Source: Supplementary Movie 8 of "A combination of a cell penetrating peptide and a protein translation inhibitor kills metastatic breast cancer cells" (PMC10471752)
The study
The authors apply NAF-1 44-67, a cell penetrating peptide derived from the human NEET protein NAF-1 (CISD2), to cultured human breast cell lines. They test it with and without cycloheximide (CHX), an inhibitor of protein synthesis, and follow cell death, cell movement, vesicles and cellular protrusions.

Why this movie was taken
It is the CHX-only condition for MCF-10A, the control (non-cancer) breast epithelial line. Companion movies show the same line untreated, with peptide alone, and with peptide plus CHX. Here the cells receive 100 µM CHX and no peptide. Live cells are imaged in a single panel: phase contrast in grey, with propidium iodide (PI) in the medium. PI signal (red) is the cell death readout; the dye stains cells whose membrane has lost its integrity. Imaging was on a BioTek Lionheart FX at 37 °C and 5% CO2. The printed clock (h:min:s) runs from 0:00:00 to about 19:56. Scale bar 100 µm.

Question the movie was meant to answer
How do MCF-10A cells look and behave over about 20 h in CHX alone, including their movement, vesicles, protrusions and PI staining?

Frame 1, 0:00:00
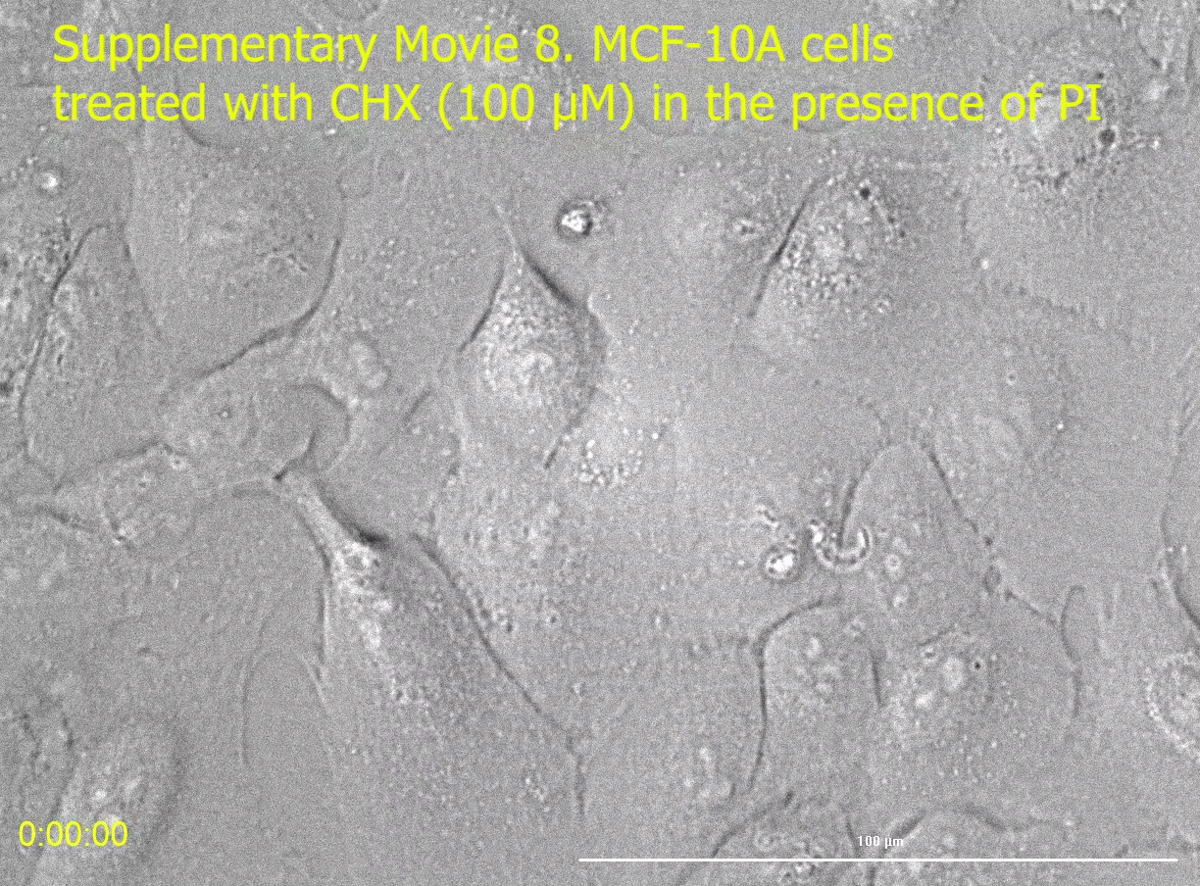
MCF-10A cells are non-cancerous breast epithelial cells that crawl and spread as a flat sheet, pushing out actin-driven lamellae, gripping the substrate through integrin adhesions and joining neighbours through cadherin contacts. Cycloheximide stalls their ribosomes at the translocation step, so from here the cells must run largely on the proteins they already hold. From other work, short-lived proteins such as cyclin D1, MCL-1 and c-FLIP would fade within hours, while actin, integrins and most organelle proteins last much longer. The movie therefore asks how long movement, vesicle traffic and membrane integrity survive without new synthesis, and gives the baseline against which peptide plus CHX is judged.

At the start the cells look alive and attached. They are broadly spread and nearly confluent, with thin margins that meet or seem to overlap. Several are polarised: one in the close-up narrows to a thick, tapered process reaching a neighbour, probably a trailing tail, though a single frame cannot show direction. Nuclei with nucleoli are visible in some cells, and granules and vesicles cluster around them, as expected for endosomes, lysosomes and mitochondria. No cell shows PI, so membranes still exclude the dye. The few small refractile bodies are probably remnants of earlier cell death or debris.

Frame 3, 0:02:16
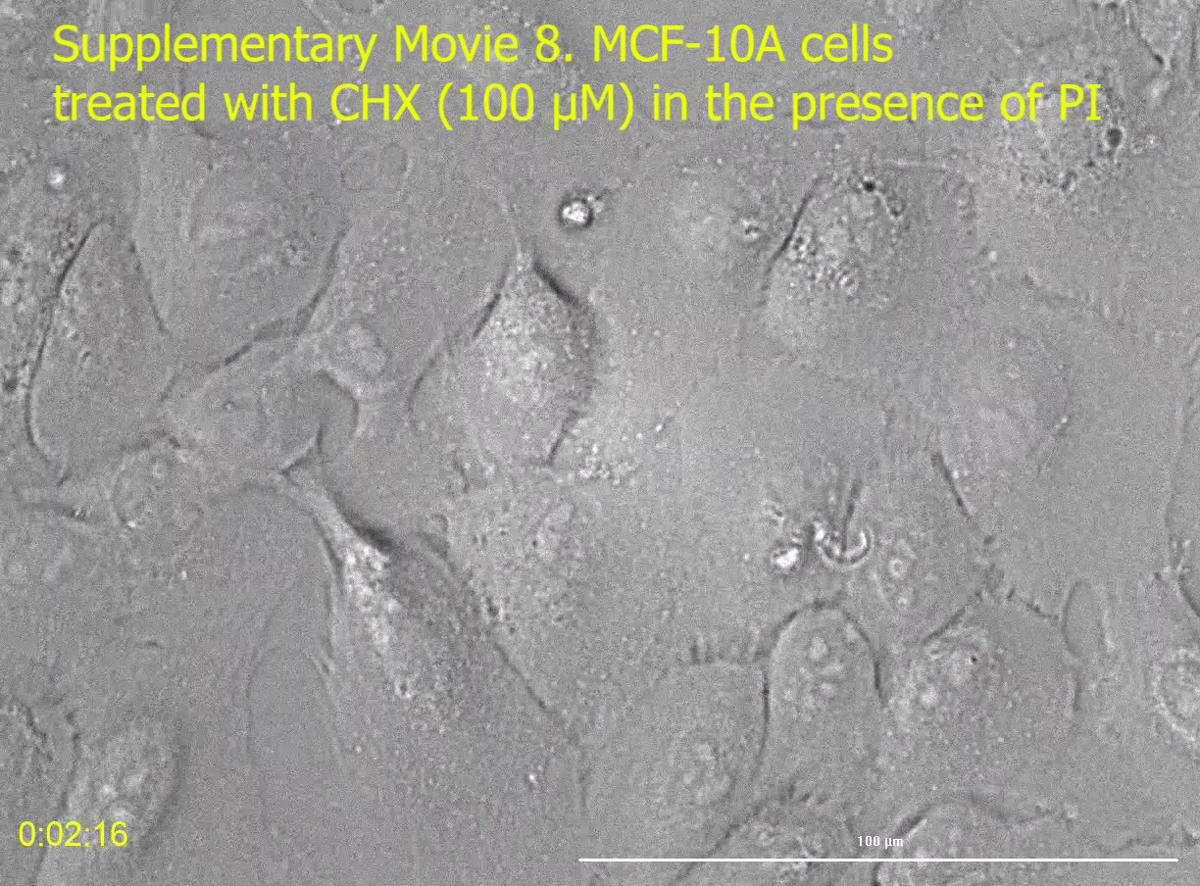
The cells have probably changed little in just over two minutes, and most differences here are not yet evidence of actin-driven remodelling. The whole field shifts together by about 1 µm and loses some sharpness, so drift and a small focus change carry most of the altered edge contrast. The central tapered cell keeps its pointed end and its place; a line a few micrometres off its left flank is clearer, perhaps a thin lamella or a neighbour's edge that was already there. At lower right, one cell's domed front is more complete, again probably through focus.

Short comb-like ribs stand out along several borders, probably ruffles, microspikes or retraction fibres. The vesicles beside the central cell look more tightly lined up, but transport cannot be separated from focus over one interval. The thick process in the lower left remains anchored, so its identity as a tail is still untested.

No cell takes up PI. CHX can halt translation within minutes, but most existing motility proteins should still be abundant, so this is essentially the baseline.

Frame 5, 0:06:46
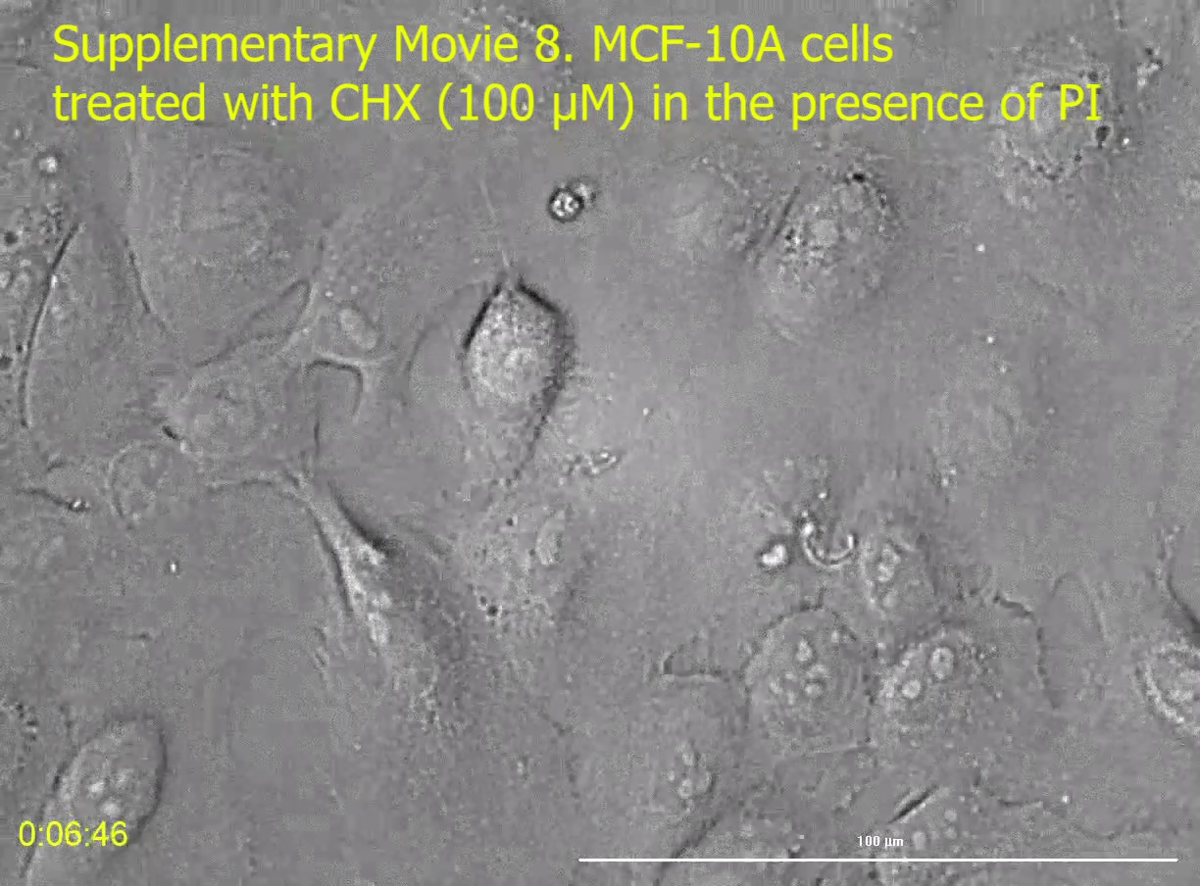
The central cell is probably contracting, with actomyosin pulling its margins inward faster than its adhesions let go. Its body has narrowed, its edges look steeper, and its pointed end has withdrawn by several micrometres. A thin thread remains in line with that end, consistent with a retraction fibre held by persisting adhesions. The pointed end therefore behaves like a rear, but with no clear advance at the opposite end, local rounding is equally possible.

In the lower right, the domed cell has become broader and rounder, so contraction is not general. The thick process at lower left stays anchored, leaving its identity as a tail unresolved. The vesicle cluster beside the central cell is now a short, beaded arc, so its contents are still being moved or deformed.

Nucleoli stand out more in several cells, probably from a focus shift rather than a CHX response. No cell takes up PI. Existing proteins are enough for this remodelling, which is too early to attribute to CHX.

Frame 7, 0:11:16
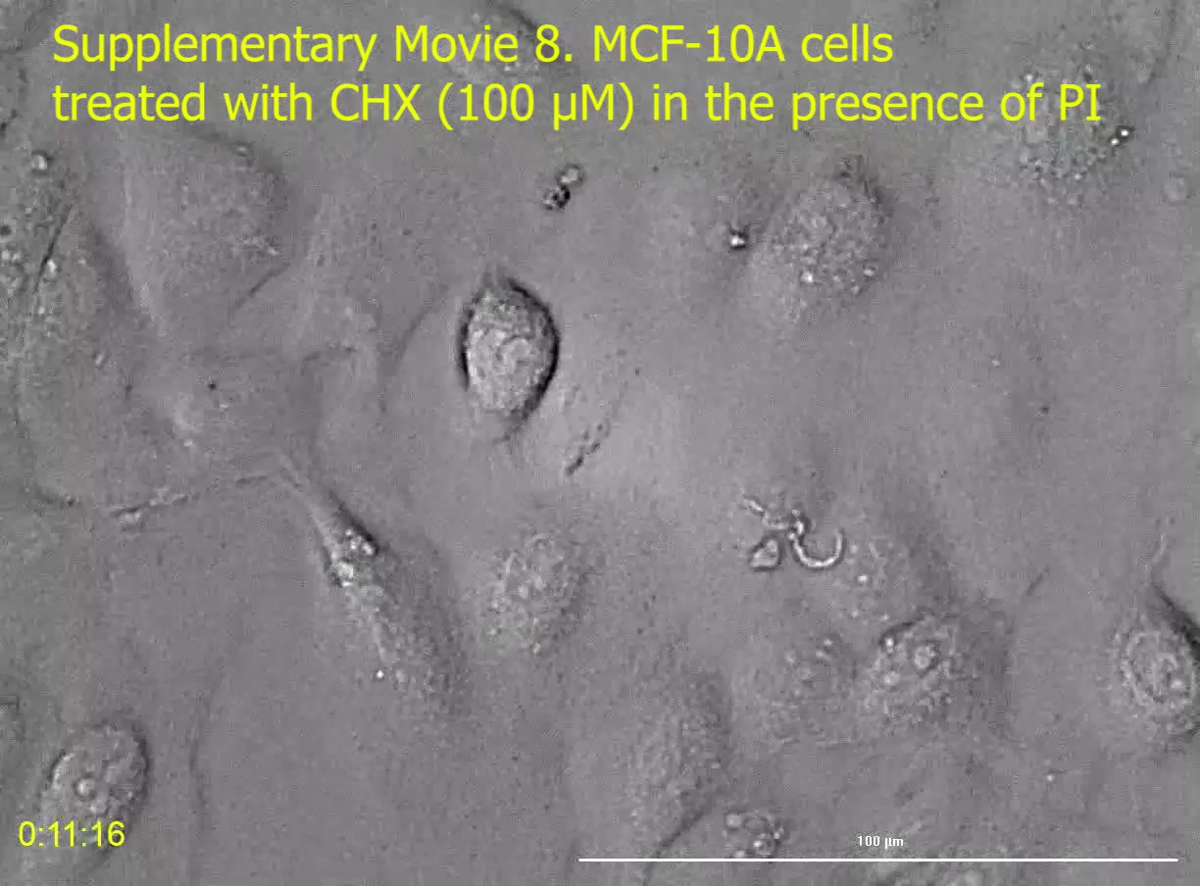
The central cell keeps contracting, and this now looks more like rounding up than crawling. Its lower extension has drawn in by roughly 5-7 µm while the upper end has barely moved and become blunter, so the earlier suggestion that the upper point is a rear loses support. A steeper edge on both sides fits cortical actomyosin tension pulling in a body whose adhesions are weakening. Early mitotic rounding, partial detachment or a passing contraction could all look like this; no condensed chromosomes or blebs are visible to decide.

The thick process at lower left still holds its neighbour, and bright granules, probably endosomes or lysosomes, now stand out at its neck. The beaded arc beside the central cell has straightened and tilted; it may be extracellular material carried on a cell surface rather than vesicles, as I assumed before.

Neighbours stay spread, though their fainter borders and nucleoli probably reflect focus. No PI appears, so membranes remain intact, and one contracting cell cannot be pinned on CHX.

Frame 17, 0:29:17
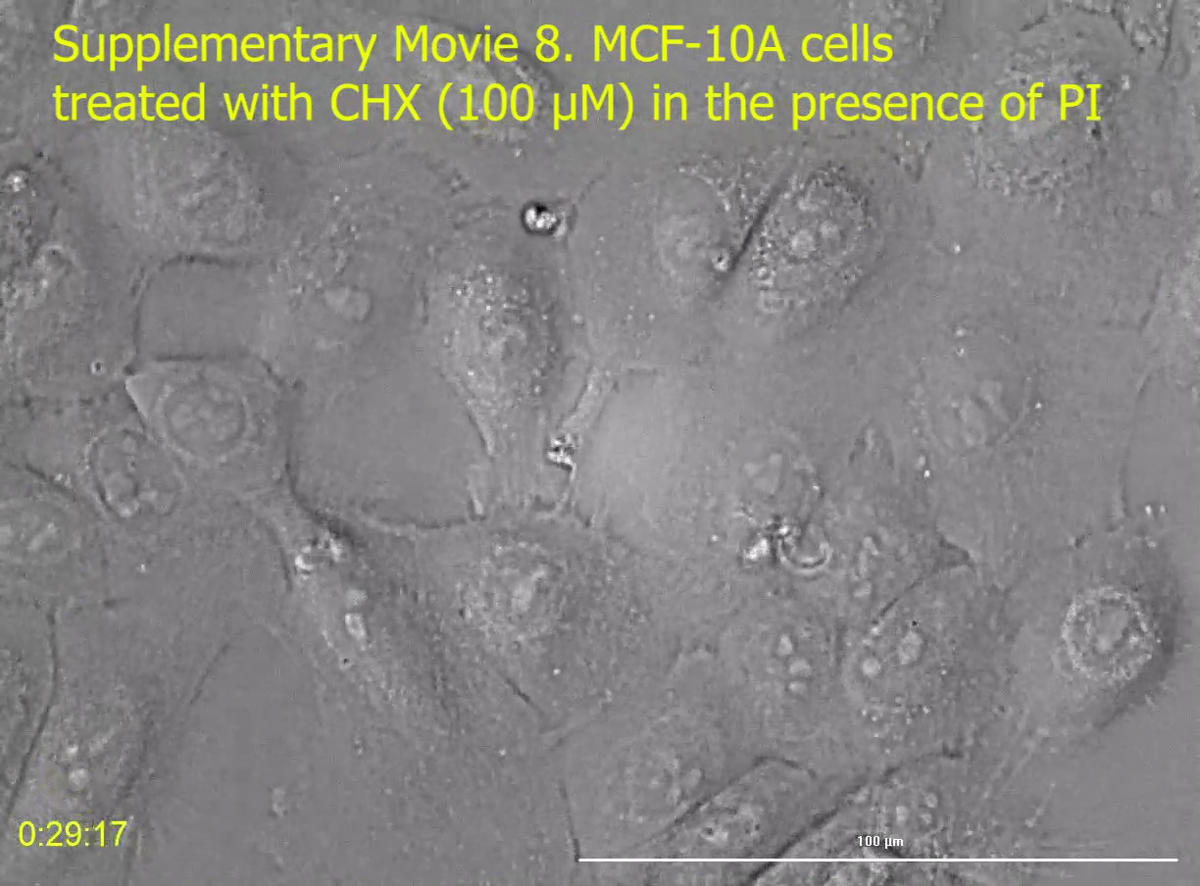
The central cell has rounded up briefly and is now respreading, while a cell at the right margin crawls fast into the field. At 0:18 the neighbours' nucleoli and ribbed edges are already sharp, yet the central cell is still compact and its lower tip hangs free above the neighbour; by 0:22 thin fibres bridge that gap, and its flatter, granular body now tapers for roughly 40 µm onto the neighbour below. The earlier contraction was therefore probably real, followed by readhesion with existing actin and integrins, although a lower focal plane helps reveal the thin base.

The clearest migration is at the right margin. A second domed cell, its nucleus ringed by granules, advances about 5 µm leftward between 0:18 and 0:29, close to 27 µm/h, while nuclei beside it hardly move, so this is crawling and not drift. Below the central cell, neighbouring margins link into a smoother arc around an apparently bare patch, as expected for edges under contractile tension. The thick process still abuts its neighbour, making a lasting contact more likely than a retracting tail.

Several cells show intact, interphase-like nuclei with clear nucleoli, and none takes up PI. Half an hour of CHX has not visibly stopped crawling or breached membranes.

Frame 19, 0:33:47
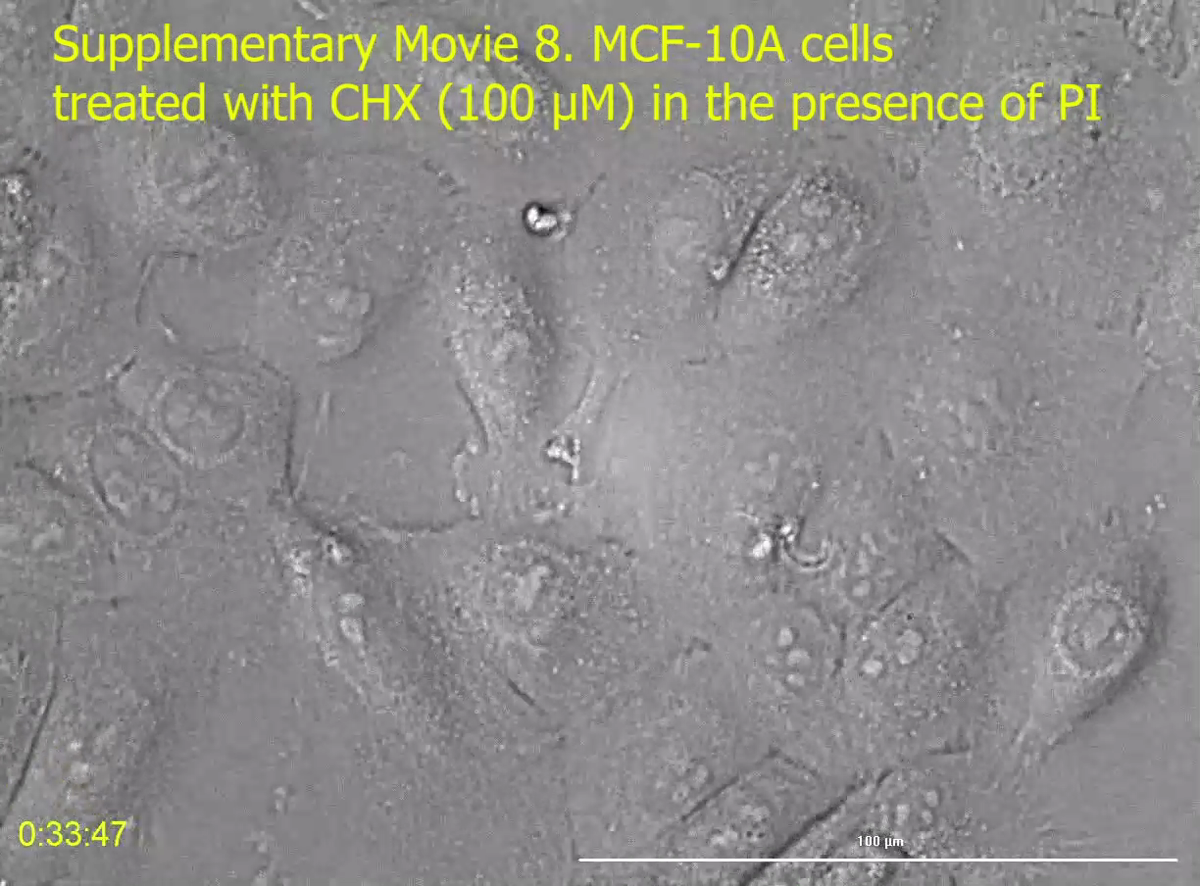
The second domed cell, whose nucleus is ringed by granules, is still crawling leftward and now polarises. Its nucleus moves about 2 µm in four and a half minutes while its neighbours stay put, and its lower margin on the trailing side straightens and draws in by roughly 3 µm. Its broad outline now tapers to a narrow end pointing down and left, with thin fibres at the tip. Because that end lies on the side toward which the body is moving, it is better read as a protrusion or a persisting side attachment than as a rear. Actomyosin contraction behind and adhesions at the tip would give this shape.

The central cell has narrowed again over its lower half, and a small lobed foot now replaces the ribs where it meets its neighbour, suggesting continued adhesion and edge remodelling. To its left, a faint line has appeared a few micrometres inside the bare patch, perhaps the edge of a thin lamella. The smaller gap's borders have become broken; spreading or slight defocus could explain that.

The thick process persists and no cell shows PI. About 34 minutes into the recording, existing cytoskeletal proteins still support crawling and reshaping, with membranes intact.

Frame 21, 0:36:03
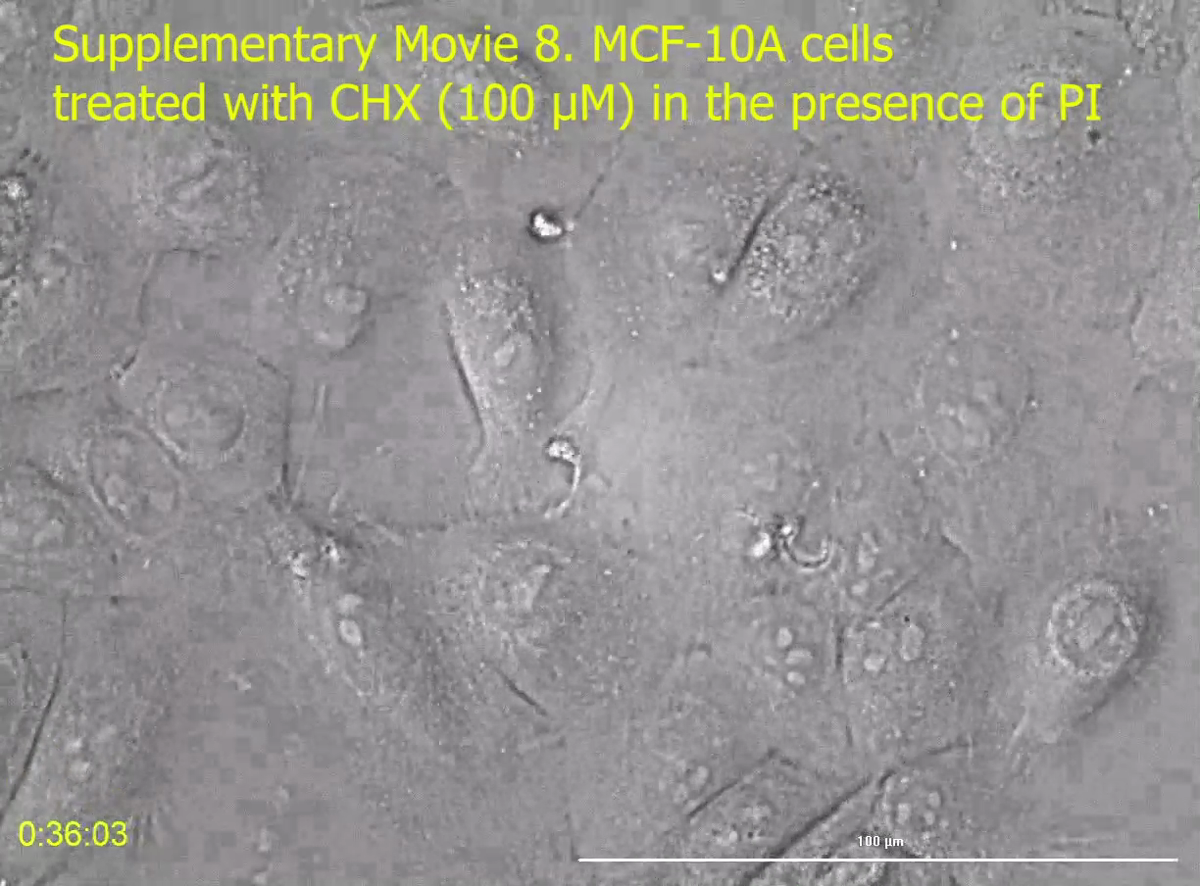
The central cell is pulling its left flank taut. The short steep edge near its base has become a smooth, concave margin about 20 µm long, while the cell body has hardly moved. This shape fits actomyosin cables under tension between adhesions at either end. The lobed foot has gone within about two minutes, leaving a faint, smooth base, so I was too quick to read it as a sign of lasting adhesion; a transient ruffle or a remnant of a retracting edge is more likely.

Inside the bare patch, the faint line stays in place, which weakens the idea of an advancing lamella and favours a fixed fibre or membrane fold. The patch's lower border is less continuous, perhaps partly from a slight focus change. Below the central cell's right side, the bright material now trails a curved tail, probably being dragged or bent by a moving cell surface.

The domed cell keeps its tapered end without clear advance. No PI appears: contractility persists on existing proteins.

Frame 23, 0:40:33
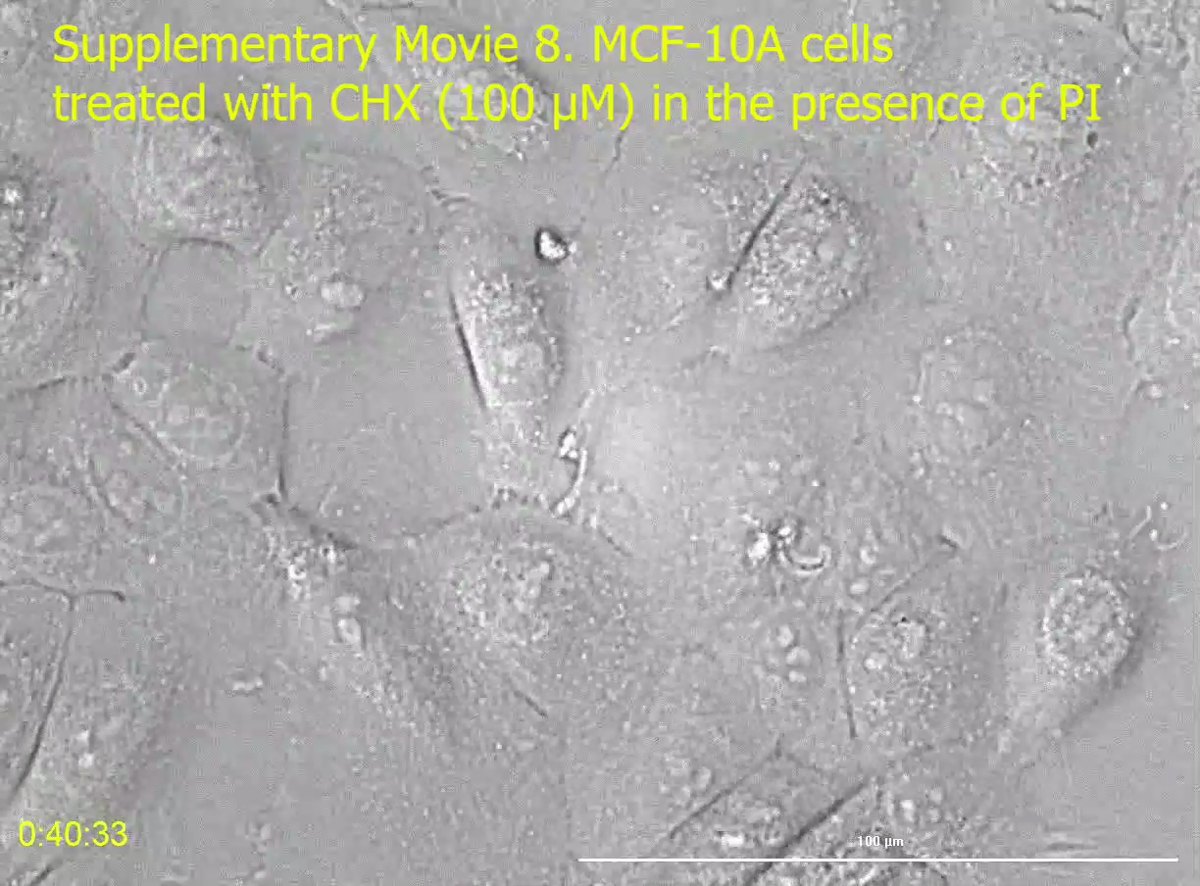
The cells keep their edges under tension rather than moving far. The central cell's flank has straightened into a steep, taut margin about 20 µm long, and the hooked lower part of that edge has faded. Short ribs are back at its base, so this contact seems to ruffle or re-form repeatedly. To its left, the smaller gap now has a smooth, rounded outline about 17 µm wide, as expected when contractile actin in the surrounding cells pulls on a free edge. Sharper focus explains part of this clarity.

In the bare patch, the upper faint line has largely gone and only a lower piece remains, so my fixed fibre reading weakens; a transient fold or thin edge fits as well. A refractile body above the central cell has shifted about 3 µm, probably debris carried on a cell surface.

The domed cell at the right margin stays tapered, and its nucleus creeps only about 1 µm further left, so its fast crawl is slowing. No PI appears: at 40 minutes, membranes remain intact.

